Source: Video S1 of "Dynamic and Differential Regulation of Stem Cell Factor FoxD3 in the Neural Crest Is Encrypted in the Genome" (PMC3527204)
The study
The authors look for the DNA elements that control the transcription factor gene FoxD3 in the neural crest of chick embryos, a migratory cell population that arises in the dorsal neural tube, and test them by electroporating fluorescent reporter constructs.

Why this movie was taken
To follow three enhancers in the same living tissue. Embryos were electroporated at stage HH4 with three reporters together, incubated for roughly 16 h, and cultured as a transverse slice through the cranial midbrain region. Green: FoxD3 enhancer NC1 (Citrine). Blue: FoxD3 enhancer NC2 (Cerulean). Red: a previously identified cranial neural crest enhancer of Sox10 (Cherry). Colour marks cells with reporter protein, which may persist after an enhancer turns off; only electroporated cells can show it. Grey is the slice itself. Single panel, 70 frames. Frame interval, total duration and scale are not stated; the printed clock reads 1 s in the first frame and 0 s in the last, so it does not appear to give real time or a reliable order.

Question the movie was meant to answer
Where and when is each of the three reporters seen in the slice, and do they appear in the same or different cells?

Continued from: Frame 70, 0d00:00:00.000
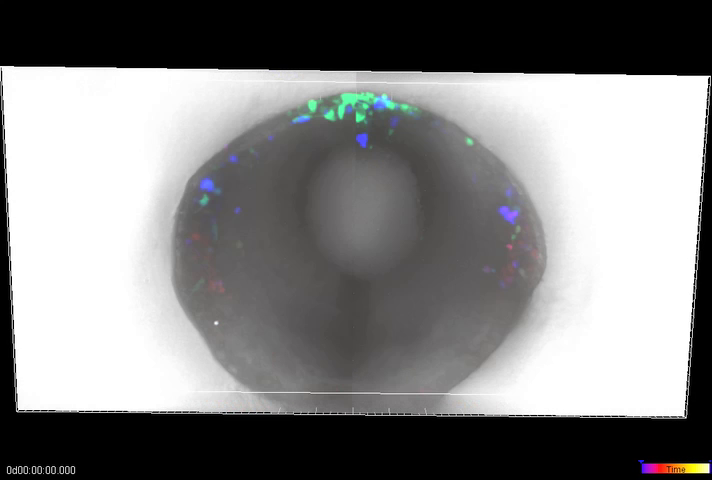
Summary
Cranial crest cells leave the dorsal neural tube and migrate ventrally beneath the ectoderm on both flanks, while the mix of FoxD3 and Sox10 enhancer reporters they carry changes. Clock readings give sequence only. At 1 s, NC1 reporter marks a dorsal midline cluster, NC2 reporter marks scattered dorsal and flank cells, and Sox10 reporter is faint and lateral. By 24 s, both flanks hold streams, with mainly NC2 cells behind and Sox10 cells at the front. By 46 s, the streams are denser, many cells carry NC2 and Sox10 signal together, and the fronts fan out medially. By 61–65 s, the trailing cells too are largely NC2/Sox10, yet NC2-only cells still lie mostly behind Sox10-only cells. Sox10 signal begins at roughly the same level of the flank from about 9 s to the end while the fronts advance, as if NC2 cells gain it on reaching that level. This fits Sox10 enhancer activation en route, though reporter maturation and movement in depth could contribute. Individual cells alternate between extended and compact phases. The dorsal NC1 cluster holds its size until about 21 s, halves by 46 s and ends near a tenth of its starting area, while NC2 cells become more numerous near the lumen. The final frame (0 s) returns to the starting state.

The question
The movie answers this largely, but not for timing of enhancer activity. NC1 reporter is mainly at the dorsal midline, strong until about 21 s and down to about a fifth by 61 s, with a few flank cells throughout. NC2 reporter is present from the start in dorsal, deep and flank cells, and becomes prominent in the streams (24–61 s). Sox10 reporter is almost confined to the flanks, faint at 1 s and abundant by 46–61 s. NC1 and NC2 mostly mark different cells; only a few cells carry both while moving (24 and 61 s). NC2/Sox10 cells are common at 46 and 61 s. One NC1/NC2 cell near a stream front probably gains Sox10 signal as well (about 27–41 s): the signal follows its outline as it moves, whereas a comparable NC1/NC2 cell farther back shows none. No convincing cell with NC1 and Sox10 but no NC2 was seen. Persistent protein, mosaic electroporation and overlap in depth prevent firm timing of enhancer activity or exclusion of co-expression.

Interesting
1. NC2 cells accumulate near the lumen without joining the flank streams: one body at 1 s, a short chain by 40 s and several by 61 s, one with NC1 tint. They may be crest precursors retained in the neural tube or cells taking a neural fate. In the avian dorsal neural tube, roof plate precursors start within the Foxd3 lineage, ventral to the premigratory crest [PMC4806459], so roof plate is one candidate. The increase is clear, but its source and their identity are not. Photoconverting the first cell, then staining for Sox2, Pax7 and Sox10, would separate division from arrival and show fate.

2. The dorsal NC1 signal collapses while dorsal NC2 signal rises, and NC1-labelled cells do not build up on the flanks. This suggests that NC1 activity is transient, with Citrine fading at or soon after departure. Yet a few NC1/NC2 cells occur far down the flanks and among late followers (24, 46 and 61 s), so NC1 may not be strictly premigratory. I am confident of the loss of signal and fairly confident of co-labelling, but not of ongoing activity. Destabilised Citrine or intronic in situ hybridisation for NC1-driven transcripts would test this.

3. Sox10 reporter begins at a nearly fixed level of each flank while cells stream through it, with a few exceptions farther back. A local cue there could trigger the enhancer, or cells leaving in turn could all need a similar time, plus Cherry maturation, to show it. I am moderately sure of the pattern. Tracking cells in three dimensions with short-lived reporters would distinguish position from elapsed time since departure.

